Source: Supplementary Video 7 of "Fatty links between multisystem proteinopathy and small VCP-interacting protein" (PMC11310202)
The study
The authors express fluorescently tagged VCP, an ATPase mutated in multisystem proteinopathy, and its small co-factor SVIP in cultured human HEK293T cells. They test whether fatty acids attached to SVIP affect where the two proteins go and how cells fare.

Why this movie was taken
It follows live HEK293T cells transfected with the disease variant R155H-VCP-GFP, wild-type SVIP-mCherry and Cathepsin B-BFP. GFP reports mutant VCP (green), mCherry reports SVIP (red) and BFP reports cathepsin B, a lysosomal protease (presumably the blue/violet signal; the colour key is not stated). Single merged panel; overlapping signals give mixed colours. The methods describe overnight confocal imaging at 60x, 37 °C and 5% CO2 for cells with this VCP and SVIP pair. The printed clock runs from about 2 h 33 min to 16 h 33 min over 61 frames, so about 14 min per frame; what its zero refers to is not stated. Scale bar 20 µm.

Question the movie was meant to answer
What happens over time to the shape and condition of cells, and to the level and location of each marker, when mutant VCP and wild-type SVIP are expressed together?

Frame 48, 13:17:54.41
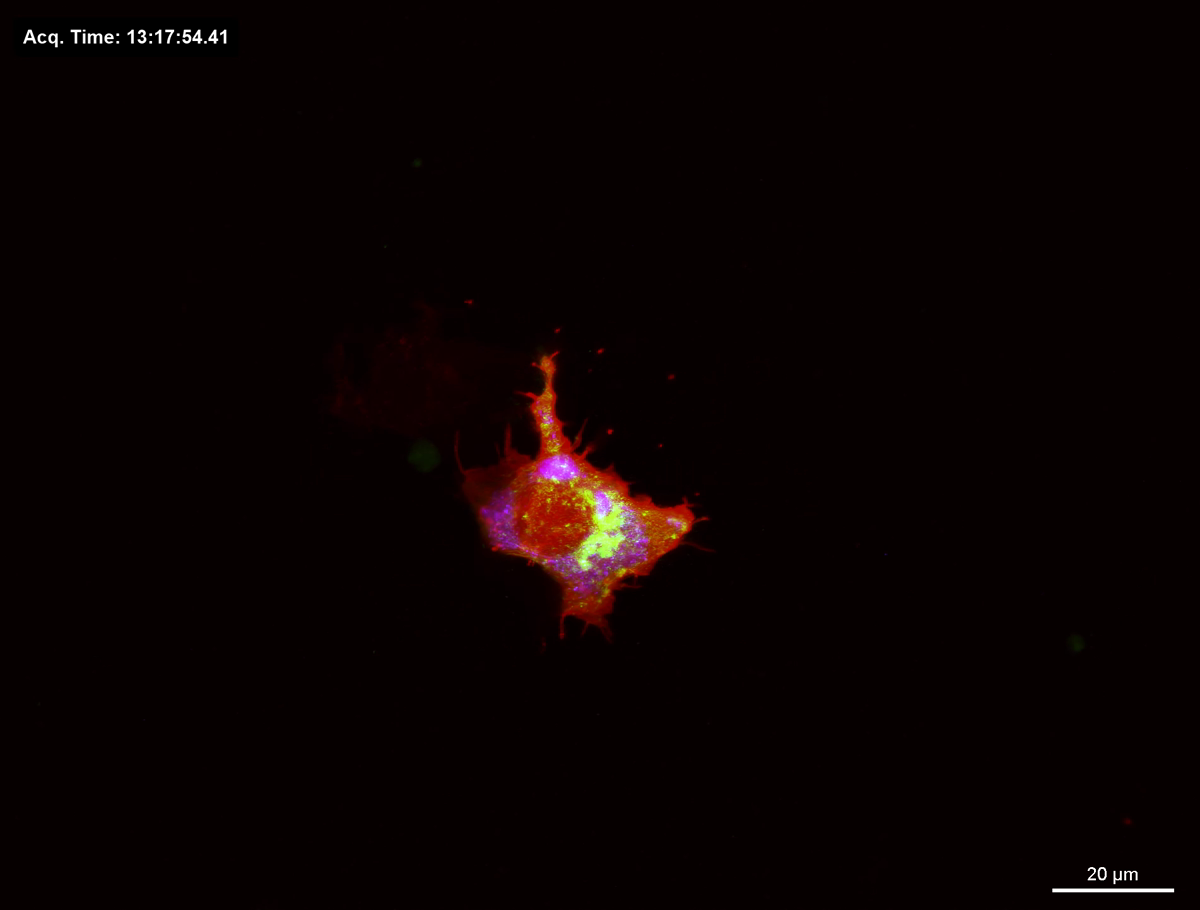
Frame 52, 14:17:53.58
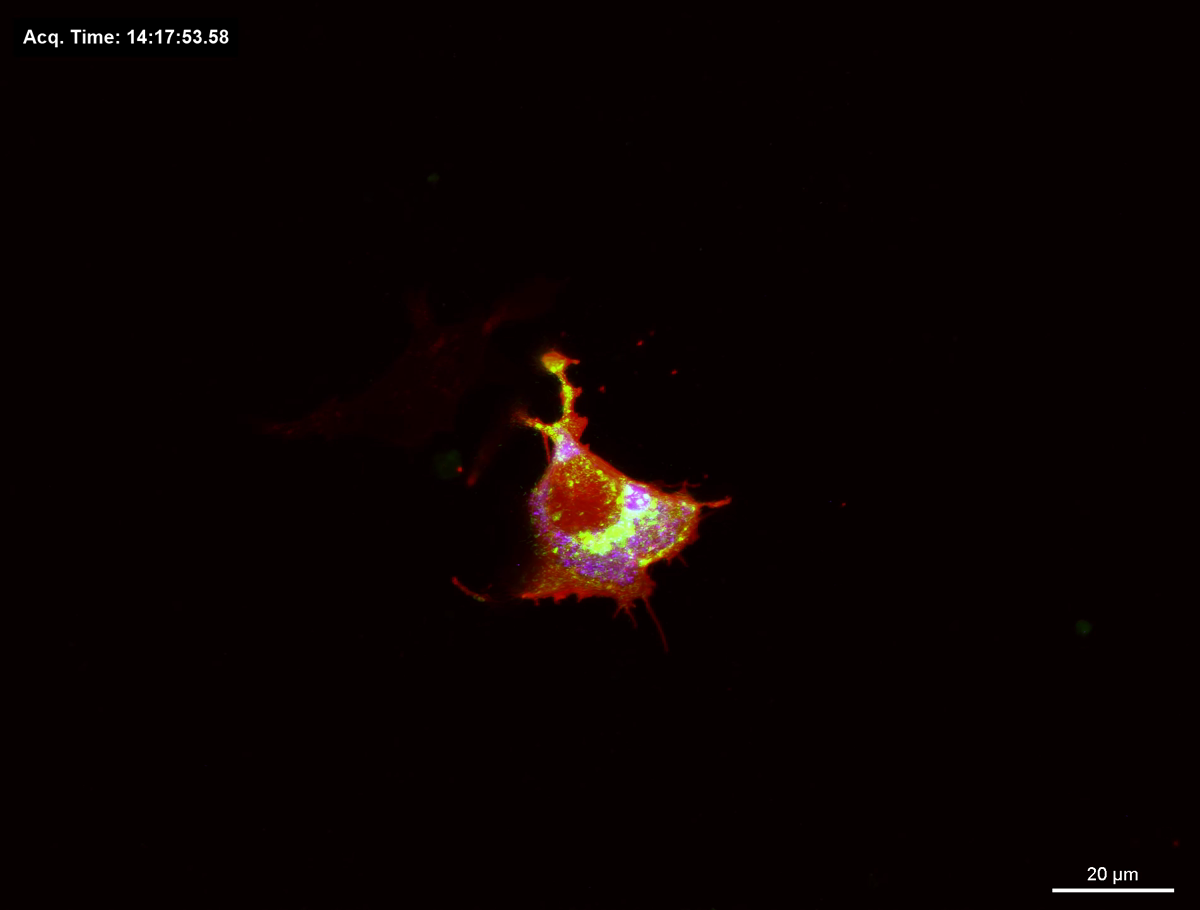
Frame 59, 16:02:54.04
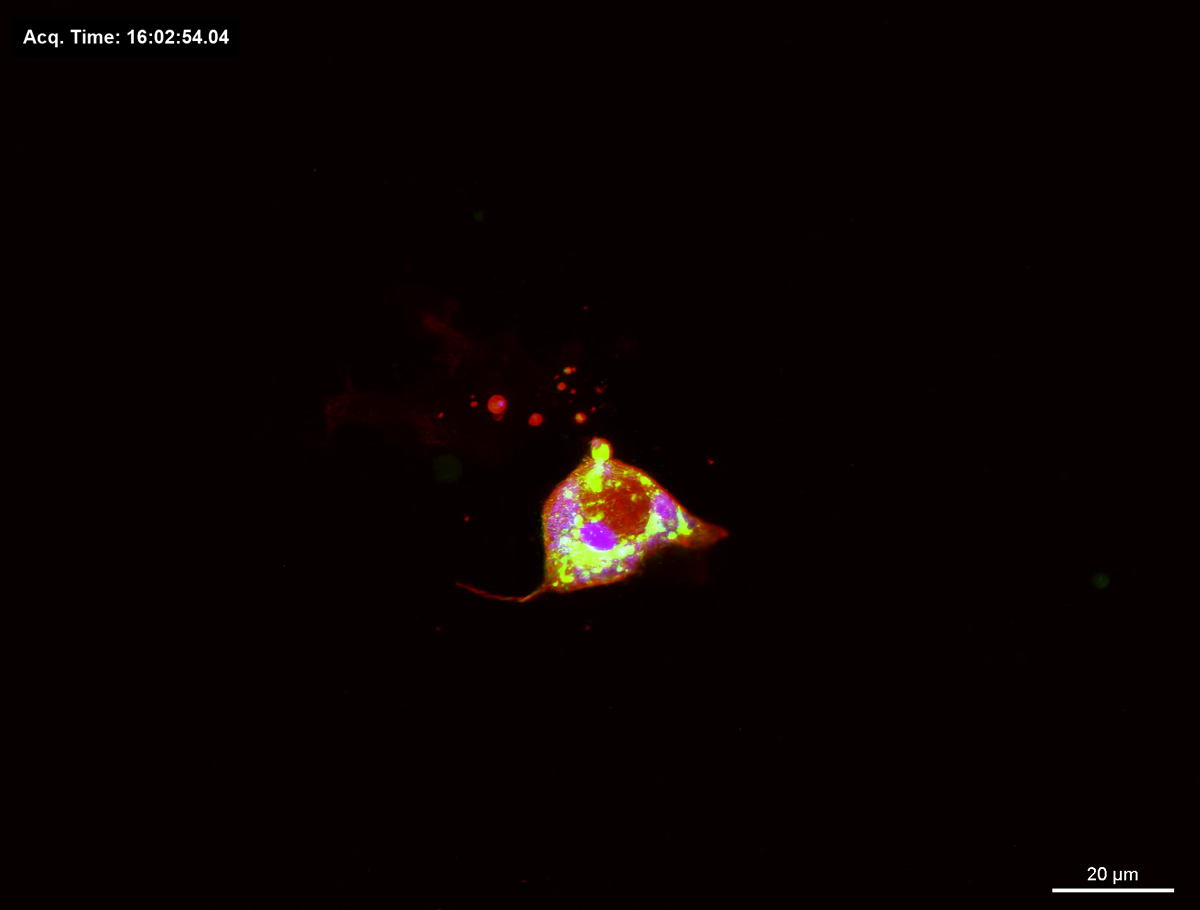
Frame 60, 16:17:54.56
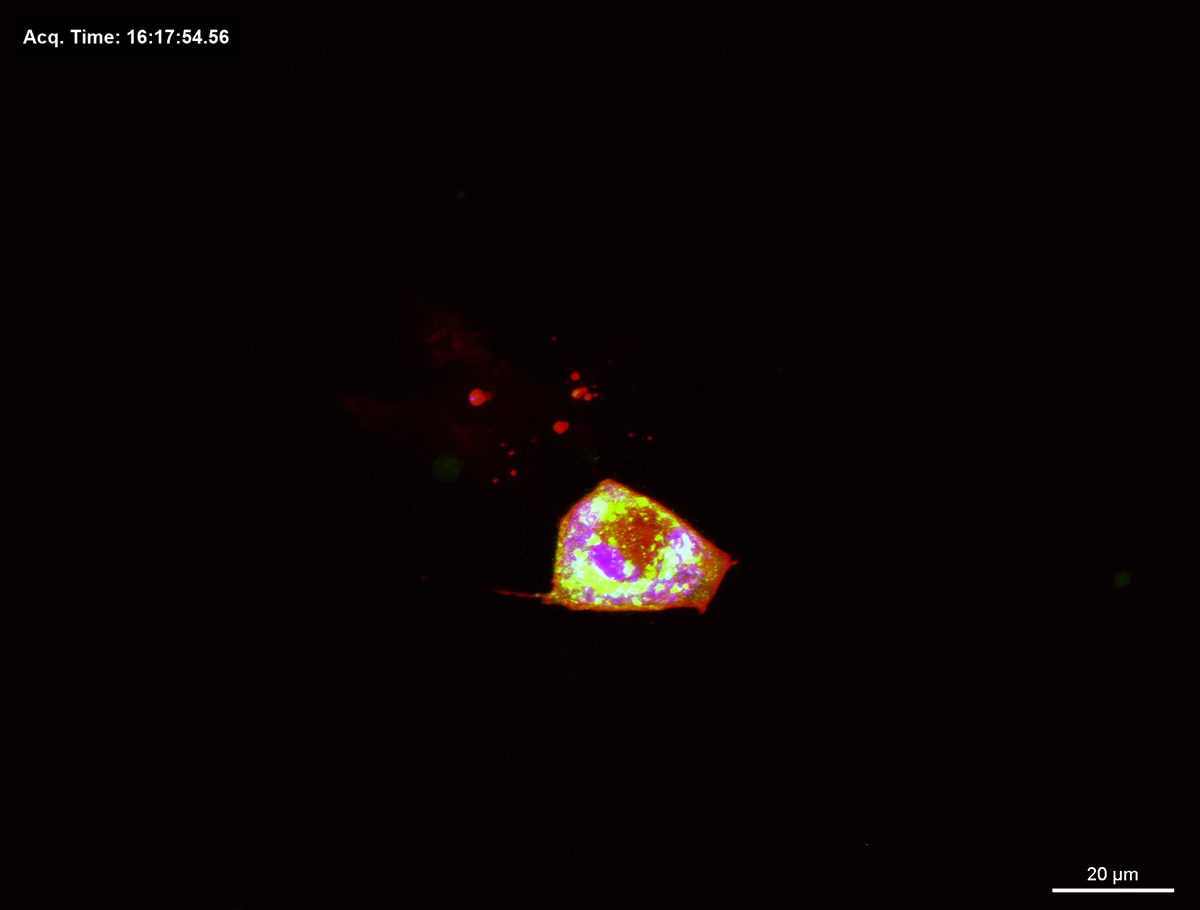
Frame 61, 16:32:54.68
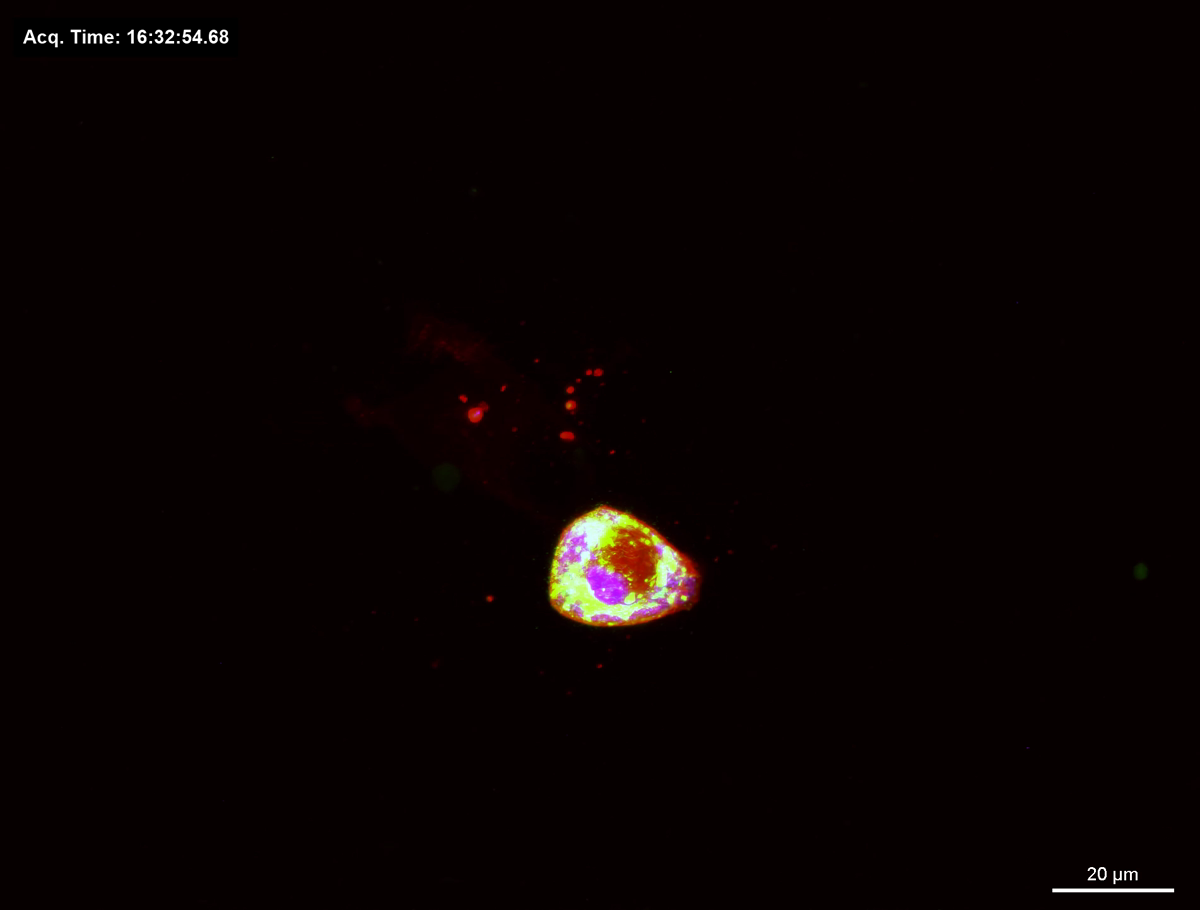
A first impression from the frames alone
Shed spheres lose VCP-GFP but keep SVIP-mCherry and a cathepsin B punctum. Seen: the beaded process was VCP-rich through frame 57. After break-up, the largest sphere drops to a mainly SVIP signal by frame 59 (about four fifths of its VCP-GFP lost in one interval, per the notes) and keeps a cathepsin B punctum to frame 61, while a few smaller fragments stay VCP-positive. Known: SVIP is lipid-anchored, VCP is largely soluble, and GFP is more acid-sensitive than mCherry. Inference: the membrane may have become leaky to soluble VCP, or the sphere may have acidified or been engulfed by the dim neighbour and its GFP quenched. The loss also implies that VCP in this sphere was not held firmly by SVIP or in a stable aggregate. The uneven outcome between fragments suggests separate sealing or leakage events.

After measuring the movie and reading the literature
Two shed cell beads abruptly lose mutant VCP
In one dying cell, two of the three beads left by a broken arm lost roughly two thirds to four fifths of their green mutant-VCP signal within 15 minutes while still looking bright red for SVIP; whether the protein leaked out or acid dimmed its green tag could not be tested.

Untested first: the movie has no leak dye, pH marker or z-stack, so the cause of the green loss cannot be settled. The one runnable test, for VCP left on the bead membrane, found none.

A cell making mutant VCP and SVIP is dying and pulling in its arms. Between frames 57 and 58 its left arm breaks into beads. By frame 59 most of the upper, VCP-rich branch appears to have been drawn back into the cell as a bright knob, so the whole fork was not shed as the first reader thought.

Two of the three beads seen in frame 58 then lose green. The largest falls 80% in one 15-minute step and levels off (29609, 5969, 4158, 4004); the second falls 80% (5807 to 1182). A hidden black-level offset could bring these to 63% and 55%. The third bead cannot be followed reliably. Red area and the cathepsin B punctum of the large bead are steady across the step and the cell's own green rises, so focus, bleaching and gain are unlikely. Some fragments keep a compact green spot.

'Keeps SVIP' is weaker than stated. Red sits at its display ceiling of about 172, so a large SVIP loss could be hidden. Only one bead has a cathepsin punctum, and it was not visible in the arm before break-up.

I choose leakage of soluble VCP through a ruptured membrane, at about 45%. It is abrupt and selective, and would spare aggregates and a lysosome. Dying cells in the sister movie do lose their VCP interior, but keep a bright rim; these beads show no rim and shrink rather than swell, which counts against it. The main rival, at about 30%, is uptake by the dim neighbour with acid dimming of GFP. The large bead lies over that cell, and the colour change is that of a published probe. The short time and the bead moving opposite to the neighbour's dim signal speak weakly against it.

The paper describes only that the cell dies. Figs 4D and 6B show red-dominant debris, Fig. 5A a cell with puncta in both colours. Rupture of apoptotic bodies is known, though this death is reported as caspase-independent. What is left is one cell with two beads: a small example of known behaviour with an undecided cause.

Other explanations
(1) Engulfment by the dim neighbour and acid quenching of GFP (about 30%). Tests missing: pH marker, z-stack, label of the neighbour's membrane. FOR: the large bead overlies the neighbour's footprint (annulus red 15-16, background 6); it shrinks and deforms; centre-weighted residual green and no rim do not contradict it; it is the colour change used by an mCherry-eGFP efferocytosis probe. AGAINST: short time; overlap in projection is not uptake; neighbour's dim signal shifts (+12,+6) px from 59 to 60 while the large bead moves (-19,-9), weak evidence.
(2) Acidification without engulfment (about 10%). Not separable from (1) here.
(3) Wrong identity: frame 59 bead is another, VCP-poor fragment (about 8%). AGAINST for the large bead: 5 px shift, same size, same single punctum. Weaker for the second bead (about 19 px, no punctum).
(4) Degradation or unbinding of VCP within the bead (about 5%). AGAINST: speed; the paper's lower protein levels are from whole lysates (Figs 4A, 5C).
(5) Focus, bleaching or gain (about 2%). AGAINST: red area and blue unchanged, cell green rising.

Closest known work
Nearest: PMC12401683 (opened by keyword). NINJ1 regulates rupture of apoptotic bodies (1-5 µm) and release of their contents. Same outcome as the favoured reading; differs in being classical apoptosis of macrophages with leak assays, whereas this death is reported as caspase-independent.
PMC11024195 (opened by keyword): mCherry-eGFP in apoptotic targets loses green and keeps red in acidic phagosomes (eGFP pKa 6, mCherry 4.5). Same colour change, opposite cause; one tandem protein and real phagocytes.
PMC3164199 (opened by keyword): SVIP is myristoyl-anchored, p97/VCP soluble; SVIP recruits VCP to membranes but they do not always colocalise. No shed fragments in the passages read.
PMC8720079 (not opened; abstract opening): plasma membrane perforation in secondary necrosis.
PMC11310202: source paper, opened.
Left as new: only that two beads of one R155H-VCP + SVIP cell show this green loss. One search for VCP or SVIP in shed vesicles found no match.

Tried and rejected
Green/red ratio as VCP per SVIP: rejected, red is clipped. LysoTracker-positive, GFP-negative red objects in the sister movie: nearly all red objects score positive (105 of 106 in the first sampled frame), so colour mixing or bleed-through cannot be excluded; not used. Carriage by the neighbour from its dim-red centroid: points weakly against, but masking changes the measured area. Rim test: works on a sister-movie ghost, shows no rim in either bead, which counts against leakage with VCP left on the membrane. Following green debris in the sister movie: identity lost between time steps. Position over or off the neighbour as predictor of green loss: the footprint edge is too faint on the right to decide.

